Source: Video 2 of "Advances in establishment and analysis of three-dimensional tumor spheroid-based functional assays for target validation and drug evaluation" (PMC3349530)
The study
The authors develop 96-well assays based on three-dimensional tumor spheroids, covering growth, migration, matrix invasion and coculture with other tissue, for use in testing cancer drugs.

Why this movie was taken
It is the timelapse example of the "confrontation culture". One 4-day-old spheroid of U-87 MG human glioblastoma cells and one 5-day-old embryoid body, grown from mouse R1 embryonic stem cells, are placed together in a round-bottomed, ultra-low attachment well. No drug treatment is mentioned for this movie. Single panel, transmitted-light greyscale on an inverted microscope, with no fluorescent marker visible; black borders come from the video format. The paper does not say which of the two bodies in the frames is the spheroid and which is the embryoid body. Images were taken every hour over 60 h (the methods say 65 h); the file has many more frames than hourly images, so frame number is not a direct clock. No printed clock or scale bar is seen in the frames checked.

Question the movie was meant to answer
What happens over time, if anything, to the two bodies and to the cells around them when they are cultured in the same well?

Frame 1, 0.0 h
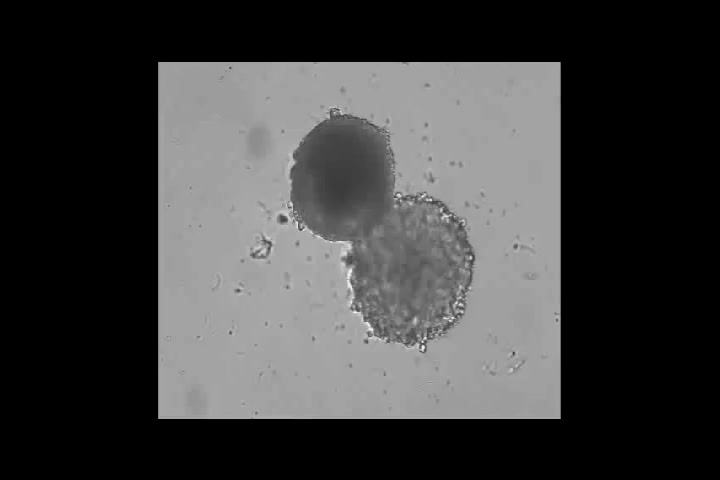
Two living cell masses share a well whose non-adhesive surface leaves them little to hold except each other: a U-87 MG glioblastoma spheroid and an embryoid body, in which mouse embryonic stem cells have begun differentiating. Cells in such aggregates are generally held together by cadherins, integrins and the matrix they secrete. In other cultures, embryoid bodies form a cohesive, E-cadherin-rich outer epithelium, while U-87 MG cells are mesenchymal-like and migratory. The confrontation tests whether the tumour cells stay put, spread over their neighbour or invade it, the embryoid body standing in for normal tissue.

At the start the two bodies already touch along a broad front but keep separate, rounded outlines with a sharp notch on either side, so they have not rounded up into one mass. One is compact: it transmits little light, and its smooth edge suggests tightly joined surface cells. The other is more translucent and grainy, with individual rounded cells bulging from its rim, as expected of looser cohesion. I would guess that the smooth body is the embryoid body and the grainy one the glioma spheroid, but without a label this remains unproven. Whether cells have crossed the contact cannot be judged, because the bodies may overlap in projection.

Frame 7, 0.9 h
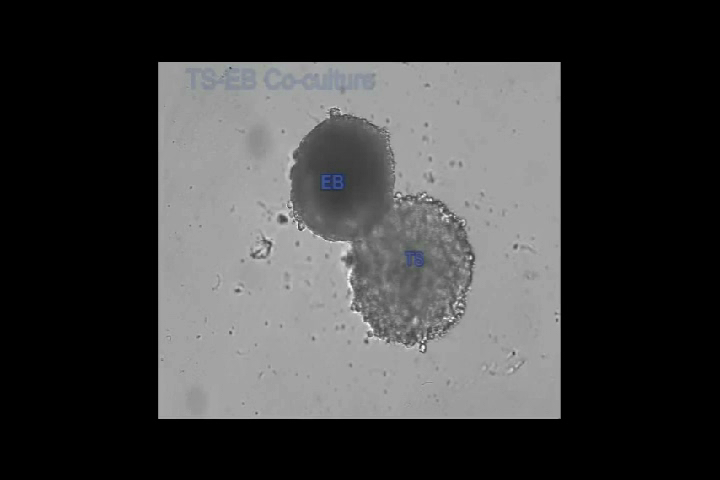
The authors' labels now settle which body is which: the compact, smooth-edged one is the embryoid body (EB) and the looser, grainy one is the U-87 MG tumour spheroid (TS), so the earlier guess was right. The difference in texture can therefore be read as a difference in tissue organisation. The stem-cell derivatives form a dense mass with a sealed-looking surface, while the glioma cells sit rounded and loosely attached at their rim, which probably makes them the readier of the two to move.

Neither body has changed. The notches beside the contact, the individual cells on both rims and even the loose particles in the medium keep their exact places. Living aggregates rarely stay so still, so this is probably one image held while the titles appear, with little or no culture time passing. It remains the starting state and is not evidence that the embryoid body resists invasion.

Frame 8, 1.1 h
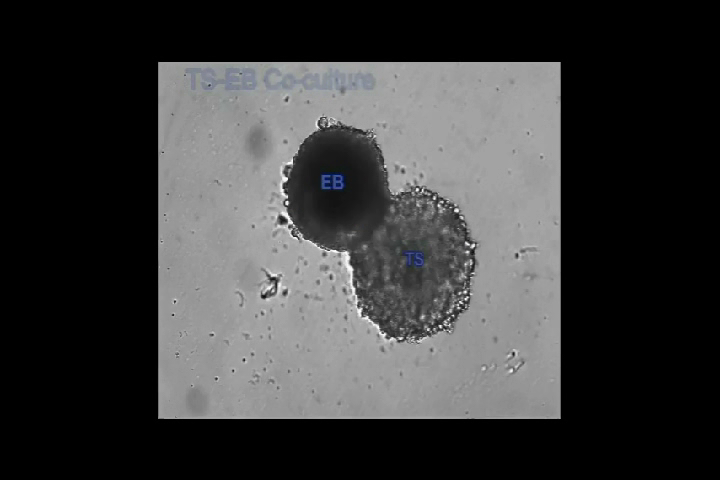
The tumour spheroid and embryoid body are beginning to adhere as one pair. In roughly the first hour the contact widens by about 8%, the notch on the spheroid's smoother flank opens, and the centres come only about 3% closer, while each body keeps nearly its own size. New cell-cell and cell-matrix bonds, with cortical tension pulling along the joint edge, would do this, as in other fusing aggregates. The pair also turns by several degrees, so the curved well floor could have rolled the bodies together, or one could have slid partly over the other; adhesion is probable, not proven.

The spheroid's surface is remodelling too: a lump beside the notch and a cell projecting from its far end are no longer seen, perhaps drawn in, shed or rotated from view. Rounded cells still cling to the embryoid body's rim. Its abrupt darkening accompanies a darker spheroid and probably reflects the title fade, not sudden compaction. No invasion is evident. The surrounding particles have shifted, so culture time is now passing.

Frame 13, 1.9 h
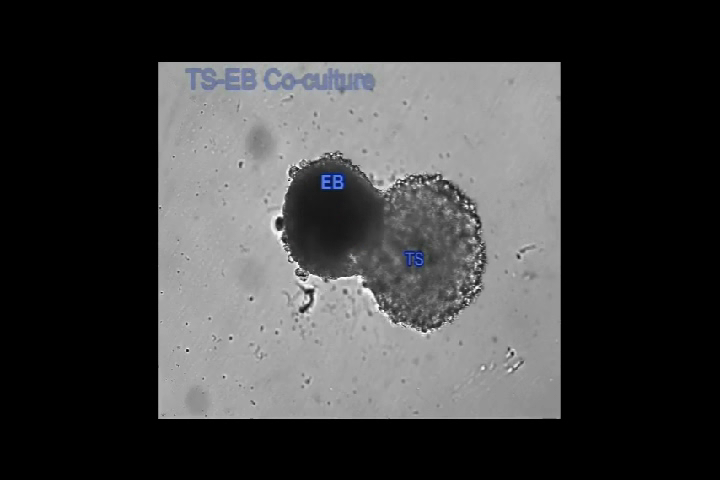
The tumour spheroid and embryoid body now behave as one joined tissue. The pair has swung by nearly 25 degrees without separating, the contact has widened by about a tenth, and the pair is some 2% shorter. The embryoid body's flank now slopes into the joint, and the notch there has opened. This strengthens the case for adhesion over bodies that merely rest together. New bonds, probably cadherin- and matrix-based, would zip the surfaces together while cortical tension pulls on the neck. Rotation may also have exposed a wider side of the contact, so part of the widening could be perspective.

The swing itself could be passive drift on the non-adhesive floor or uneven pulling by cells. It falls between two successive images, probably about an hour apart, so its path is not seen. Rounded cells still cling to both rims and each body keeps roughly its size. The embryoid body's dark mass remains distinct, so there is joining but no visible invasion.

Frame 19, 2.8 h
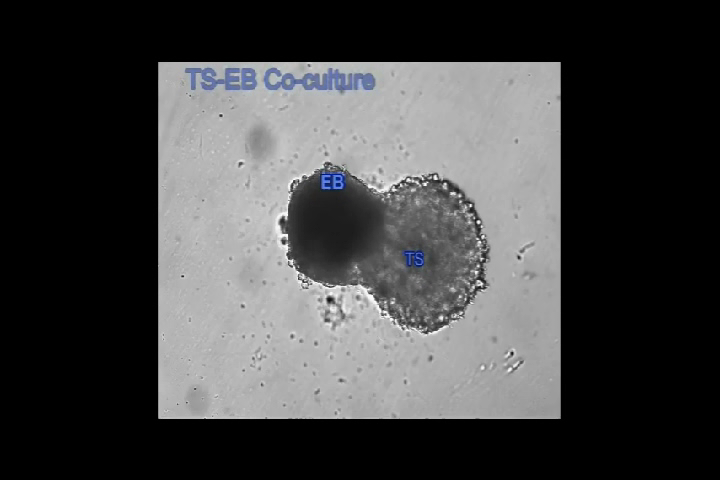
The joint between the embryoid body and tumour spheroid is widening and smoothing as the two are drawn together. The contact is almost a tenth broader and the centres about 2% closer, while the step on the embryoid body's debris-facing flank has become a continuous slope into the spheroid. The junction is therefore both enlarging and losing its sharp corner. Spreading adhesion, with tension in the surface cells acting across the new bonds, would probably do both.

The embryoid body also looks more angular, its free side flattened, though it is only a few percent smaller at most and the spheroid keeps its size. Slight contractile compaction of the embryoid body could explain this, but so could a tilt, since the pair has again turned by a few degrees. Cells along the spheroid's free rim now stand out as separate rounded beads, hinting at looser cohesion there, though focus may contribute. The dark mass keeps a distinct boundary, so invasion is still not evident.

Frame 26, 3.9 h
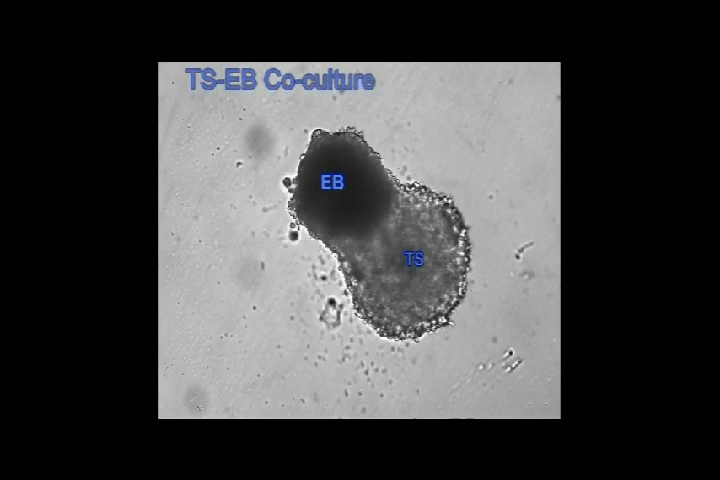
The embryoid body and tumour spheroid are smoothing into a single pear-shaped tissue. The notch on one flank is now shallow, the other flank is one continuous curve, and the contact is about a tenth wider. The centres have come only about 2% closer and the overall length has not changed, so filling of the joint is running ahead of shortening. Tension in the surface cells on either side of the joint, with cells shifting into the corners, would produce this.

The pair has swung back by nearly 30 degrees between successive images without parting, which again argues for firm adhesion. The joined tissue keeps the same projected area, so there is no sign that either body contracts.

A beaded margin now runs almost unbroken from the spheroid's rim along the embryoid body. Glioma cells may be starting to spread over it, but embryoid body cells were already bulging there, so their origin is unknown. The dark mass now fades more gradually into the spheroid; overlap or tilt could explain that as well as mixing, so invasion remains unproven.

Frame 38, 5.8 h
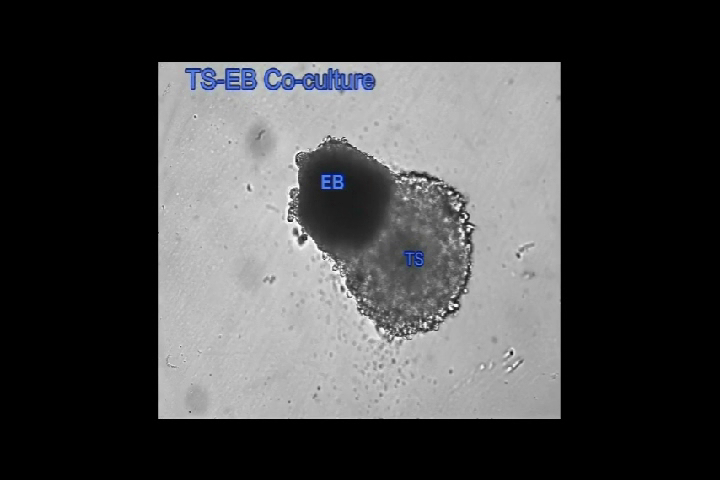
The embryoid body and tumour spheroid keep drawing together. The pair is about 2% shorter end to end, the centres are some 3-4% closer, and the neck is nearly a tenth wider. On the debris-facing flank, the concave waist has filled to a nearly straight edge. Adhesion spreading across the contact, with surface tension pulling the joint outward, would do this; glioma cells shifting into the corner may help, as rounded cells now line that stretch, though their origin is unknown. The opposite flank keeps a shallow corner.

The dense embryoid body now sits further into the spheroid's outline, either nesting into softer tumour tissue or overlapping it after a slight tilt. Its inner edge has become crisper, so the gradual fade noted at 3.9 h was more likely overlap or tilt than mixing. The tumour rim stays rough and beaded, with a few cells projecting, while the embryoid body keeps about its size. This fits fusion between tissues that stay distinct, without visible invasion.

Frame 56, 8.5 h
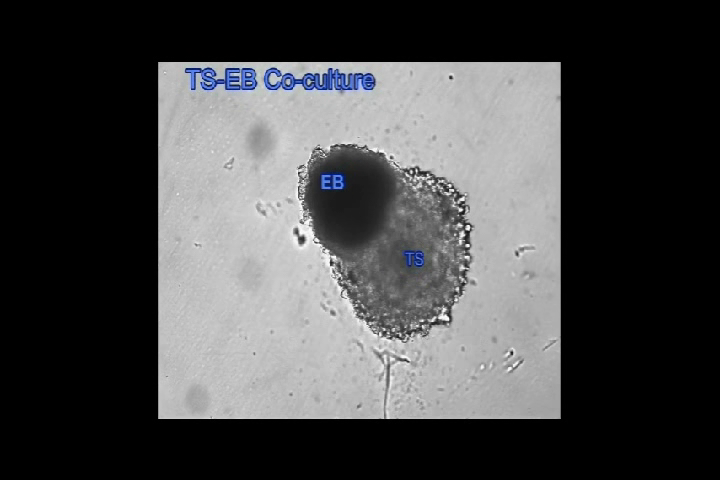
The embryoid body is acquiring a translucent cellular coat while its fusion with the tumour spheroid advances slowly. The separate cells that bulged from its free side have given way to a nearly continuous scalloped fringe, and the dark core inside looks slightly smaller and rounder.

Two processes could do this. Glioma cells may be spreading around the embryoid body, as less cohesive tissues often envelop more cohesive ones in other mixed aggregates. Alternatively, its own outer cells may be loosening or differentiating as the core compacts. No advancing edge can be followed from the joint to the far side, so I lean slightly toward local cells; rotation could also expose such a fringe.

The pair is a few percent shorter and more egg-shaped, consistent with continued tension, though one shallow corner persists. A bright cluster now projects from the spheroid's rim, perhaps cells being extruded or dying. The branched strand beside the spheroid drifted in, so it is not an outgrowth. The core boundary remains distinct, without visible invasion.

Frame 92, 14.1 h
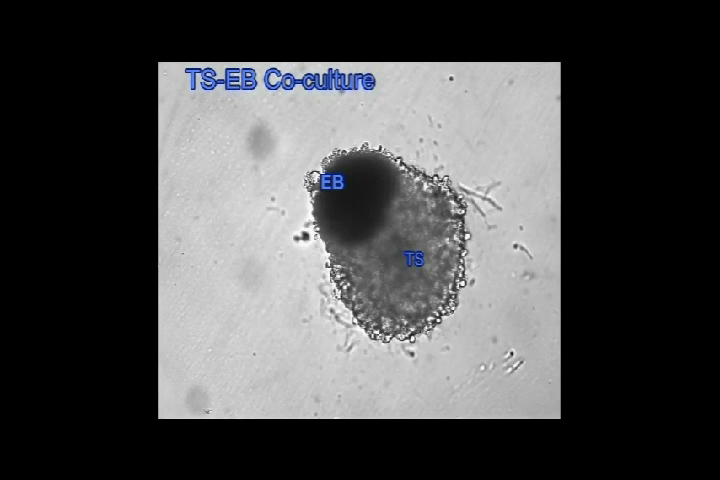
The embryoid body and tumour spheroid are rounding together steadily, so the pear is becoming short and broad. The pair is almost a tenth shorter, the joint over a tenth wider, and the last clear corner there has gradually filled to a beaded, nearly straight slope. Tension over the joint surface, with glioma cells probably shifting into that corner, would do this and nest the core more deeply.

The embryoid body's dense core shrinks by about a tenth, mostly in width, while the tumour side keeps its area and so takes up more of the mass. Core compaction, loss of embryoid cells at its edge or early replacement by tumour cells could each shrink it, and a turn of several degrees adds uncertainty. The core keeps a recognisable boundary, so invasion is possible but not shown.

The coat noted at 8.5 h is not a steadily advancing envelope. Rounded cells persist over the far end, but along the outer flank the fringe thins and a bright clump remains, suggesting regrouping, shedding or extrusion. The spheroid's bright cluster is gone by about 11 h, lost or reabsorbed, while its rim cells stay rounded and loosely attached.

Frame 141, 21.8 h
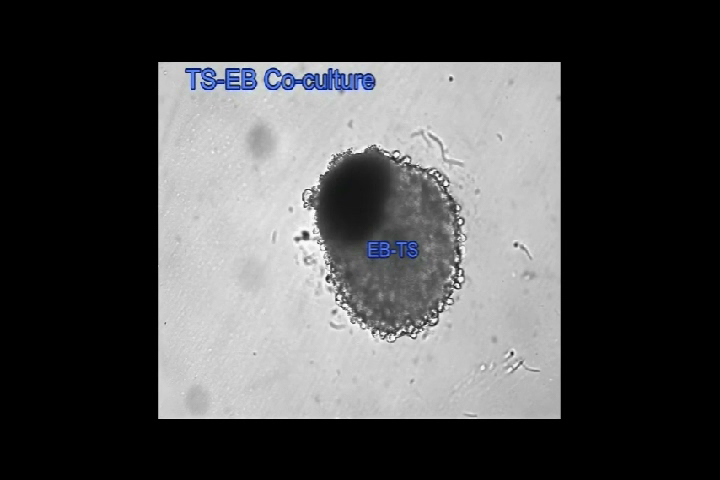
The embryoid body and tumour spheroid are now rounding into a single egg-shaped tissue, and the authors have replaced their separate labels with a joint "EB-TS". Both flanks beside the joint have filled gradually: the straight slope left at 14.1 h now bulges into a shoulder, and the hollow on the opposite flank is almost gone. Surface tension, with glioma cells shifting into the hollows, would do this as the pair shortens by a further 4% or so.

The tumour side is also losing transparency: it passes nearly a tenth less light relative to the medium and its mottling fades. Closer packing or a thicker, rounder body would do this; dying or mixed-in cells might too.

The embryoid body's dense core is roughly a tenth narrower and still eccentric, nested against one side. Compaction, cell loss or replacement by tumour cells from its inner face could each explain that. The core remains recognisable, so the tissues have fused in outline without visibly mixing.

From about 18 h the tumour's rim cells stand out as rounder, separate beads, suggesting weaker attachment, shedding or death, though focus may contribute. A clump still clings to the embryoid body's outer flank; no envelope is seen advancing around it.

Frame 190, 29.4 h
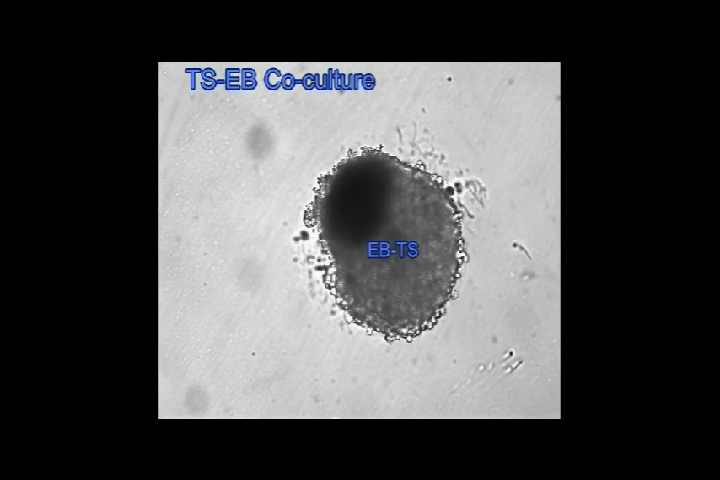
The embryoid body's dense core is again gaining a translucent cellular coat, while fusion of the overall outline has nearly stalled. At 21.8 h the core almost reached the outer flank. A grainy layer has since built up there, clearest from about 25 h, and the core now sits slightly inside it and is a few percent narrower. The thinning noted at 14.1 h was therefore not lasting. The layer thickens in place, with no edge seen advancing from the tumour, so loosening or differentiation of local embryoid cells, or their death, seems at least as likely as envelopment by glioma cells. Slight rotation could also add to it.

The tumour's large, separate rim beads have become smaller and closer-set, suggesting some were shed or drawn back in. Dark clumps gathering beside the tissue may include dead cells, although the looped strand drifted in. The pair keeps its length and the core remains distinct, so core erosion is possible, but invasion is still not shown.

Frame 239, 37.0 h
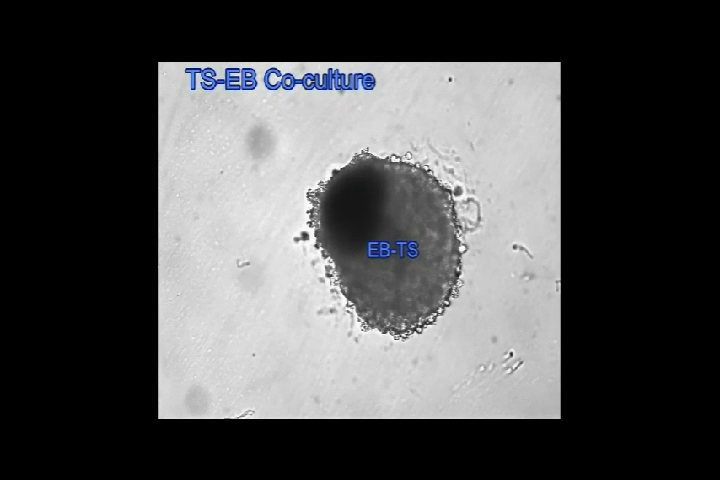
The joined tissue is still contracting slowly and reshaping, almost entirely on the tumour side. Overall length hardly changes, but the tumour side loses about 5% of its projected area: its shoulder beside the embryoid core becomes fuller while the opposite tumour flank draws in to a straighter taper. It also passes about 6% less light, which fits closer packing or a thicker body. Continuing surface tension and glioma-cell rearrangement would do this.

The pair also turns by roughly 10 degrees, and this accounts for the inner edge of the embryoid core moving toward the outer flank. The core's outer edge moves by about as much and the core keeps its width, so it has not visibly lost tissue to the tumour. Its inner and lower edges grade softly into tumour tissue; local mixing, cell death or overlap in projection would look similar, so invasion is still unproven.

The coat noted at 29.4 h is again not thickening steadily. Its large clump is lost or dispersed by about 32 h, leaving separate tufts on the outer flank and a thinner shoulder by 37 h. This favours local loosening and shedding over envelopment by glioma cells. Rounded cells persist around the tumour rim, so turnover probably continues there too.

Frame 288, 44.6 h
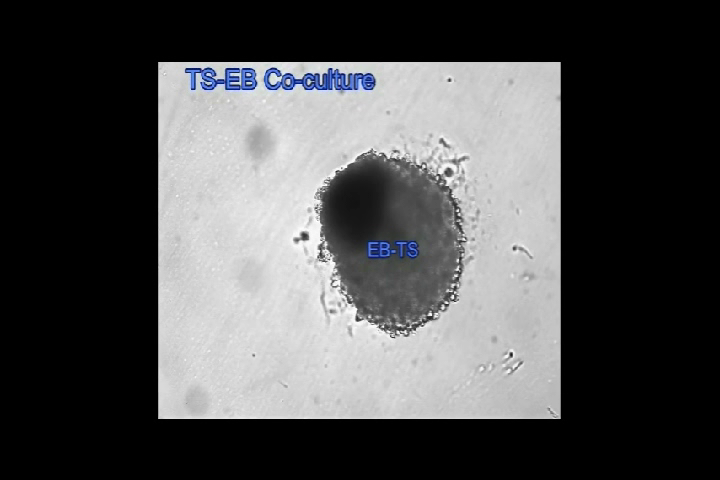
The embryoid body is losing or drawing in its loose outer coat, while its dense core and the joint with the tumour stay almost unchanged. The separate tufts on its outer flank gather into one projecting clump by about 40 h, which then flattens to a thin grainy patch by about 42 h; the core's shoulder is left nearly bare and smooth. A second clump builds up lower on that flank, beside the joint. Cells may be regrouping, detaching or dying, and this again argues against a steady glioma envelope.

The core again keeps its width and eccentric position, which weakens the case for progressive replacement by tumour cells. Its inner edge still grades softly into the tumour, so local mixing, overlap or tilt remain possible.

The tumour keeps a closely beaded rim of rounded cells, and the pair is barely shorter. Rounding has therefore nearly stalled with the two tissues still distinct, perhaps because surface tension is now balanced by the stiffness of the core.

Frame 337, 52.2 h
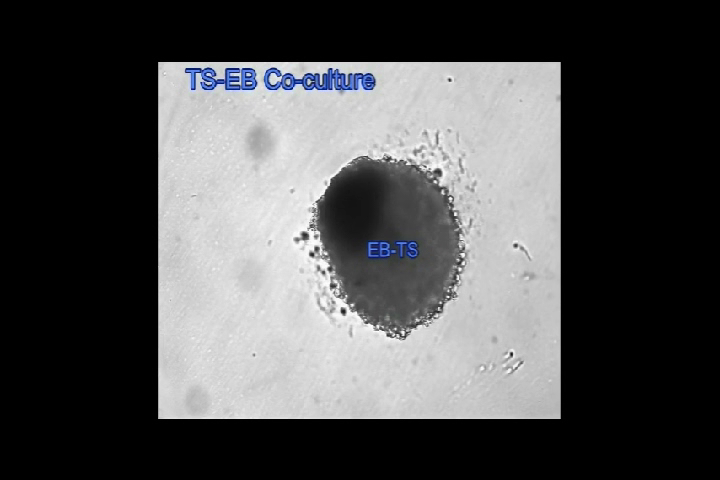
The joined tissue is shedding cells beside the joint while fusion of its outline creeps on. The clump noted at 44.6 h low on the embryoid flank breaks up by about 47 h. From about 48 h, dark round bodies gather just outside that stretch, and more lie there by 52 h. They are probably dead or detached cells, from either tissue, trapped by the curved well floor, although some could have drifted in. No cells are seen crawling out, as expected where the surface offers no grip.

Where the clump was lost, the flank beside the joint is now a nearly straight slope, and the pair is 3-4% shorter. Slow surface tension and loss of loose cells would both do this. The embryoid core's outer shoulder is smoother and barer, with one grainy tuft left lower down, again unlike an enveloping glioma layer.

The tumour side turns more opaque and even, passing nearly a tenth less light while its outline barely shrinks. Thickening, denser packing or interior death could each do this. The dense core keeps nearly its size and eccentric place, but its inner and lower edges stand out less against this darker tissue; limited local mixing is possible, and progressive replacement by tumour cells is still not shown.

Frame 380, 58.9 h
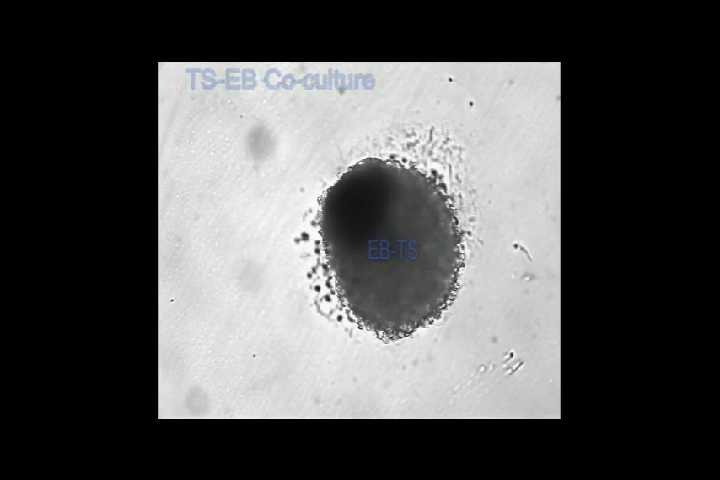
The joined tissue keeps shedding cells from its margin while its two parts hold their arrangement. More dark round bodies collect beside the joint, mostly early in this interval, and others cluster along the tumour's flank near the embryoid body by 58.9 h. They are probably dead or detached cells, but their origin is unproven and some may have settled from the medium.

The pair has turned a few degrees as a unit, with the core and the tumour's far tip swinging in opposite directions. This accounts for much of the core's apparent shift, so it is not evidence of migration into the tumour. The embryoid body's outer tuft has thinned, yet its bare shoulder has regained a fine scalloped rim. Local loosening could produce that, as could glioma cells arriving or rotation exposing another side.

The core keeps its size, eccentric place and soft inner edge. Near the end, the tissues have therefore fused in outline and remain visibly distinct; limited invasion may be hidden, but wholesale replacement of the embryoid body has not occurred.

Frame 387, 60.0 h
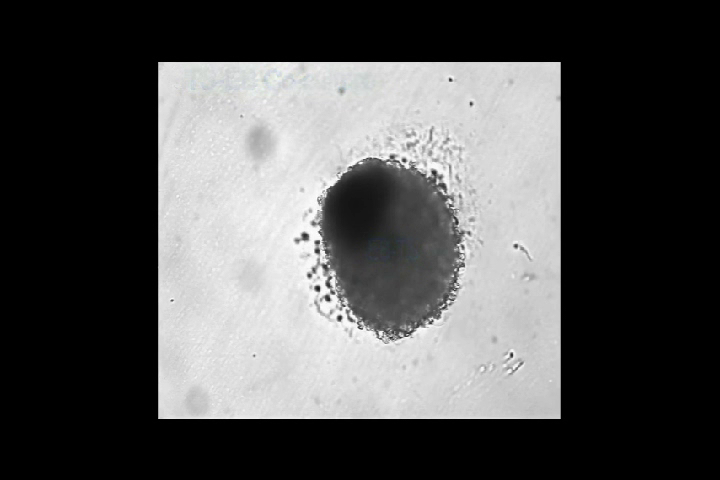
The joined embryoid body and tumour spheroid do not change here: the core, the soft inner boundary, each rounded rim cell and the shed bodies beside the joint all keep their exact places while the labels fade. This is almost certainly one image held as the movie closes, so it says nothing about whether shedding or rearrangement has stopped.

The end state is therefore the one reached by 58.9 h. Two separate bodies have adhered and rounded into one egg-shaped tissue, probably through new cell bonds and surface tension, while the dense embryoid core stays eccentric and recognisable. The tumour has neither replaced it nor visibly enveloped it. The soft boundary could hide limited glioma invasion, but overlap in projection would look the same; separately labelled cells or sections would be needed to decide.

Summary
Two cell aggregates on a non-adhesive floor can grip mainly each other. The U-87 MG spheroid and embryoid body begin in contact but separately rounded, with sharp notches (0 h). By about 2–3 h they turn as one unit and the contact widens by about a tenth per image, probably as new cell-cell and matrix bonds form and surface tension pulls on the joint. The pair is pear-shaped from about 4 h; by about 14 h roughly two-thirds of its shortening, just over a quarter overall, is done. It becomes egg-shaped from about 22 h, then changes slowly. The dense embryoid core narrows until about 29 h, then keeps its width and stays eccentric and recognisable to the end. Meanwhile the tumour side becomes steadily more opaque. Cells on the embryoid flank repeatedly form loose tufts and lose them. From about 48 h dark round bodies, probably dead or detached cells, collect beside the joint. The movie consists of 64 distinct images, each held for several frames, which fits hourly imaging, so times are good to an hour or so.

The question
The movie answers this partly. It clearly shows two bodies adhering and fusing into one outline: compare 0 h (two spheres), 2.8 h (joined, notches opening), 14.1 h (short, broad pear) and 37.0–60.0 h (egg). The surroundings change too: loose cells and dark bodies gather at the margin by 60.0 h, with no sustained outgrowth onto the floor. Whether glioma cells invade or replace embryoid tissue is not resolved. The smaller core and its soft inner edge at 37.0 and 60.0 h are compatible with invasion, but also with compaction, cell death, rotation or overlap. Complete replacement has not occurred. There is one unlabelled pair and no control. In the paper's companion movie, with GFP-labelled tumour cells and older embryoid bodies, the bright tumour area grows about threefold in the untreated pair and hardly changes with the Hsp90 inhibitor, and bright spots appear over the untreated embryoid body. Spread of tumour cells is therefore plausible here, although saturated brightness and scattered light limit that comparison.

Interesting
1. The tumour side becomes darker and more uniform between 14.1 and 60.0 h, passing about 30% less light, although the surrounding medium does not darken. It may be thickening, compacting or dying inside; embryoid cells may also be spreading into it. I am fairly sure of the darkening, unsure of the cause. Optical sections with viability dyes and species-specific labels, beside a lone spheroid, would test this.

2. The embryoid coat appears, regroups and disappears (8.5, 29.4, 44.6 h) without an edge advancing from the tumour. This suggests local loosening and shedding, with moderate confidence. Differently labelled cells and a lone embryoid body would test it.

3. The core stays eccentric, only partly enclosed. Tension differences may favour partial engulfment, or a stiff core or slow rearrangement may stall it; this is a guess. In mixed embryoid bodies, two weakly interacting cell types can stay side by side without one enveloping the other (PMC3925315), which is another possibility. Longer imaging, surface-tension measurements, and myosin or cadherin inhibition would separate these.

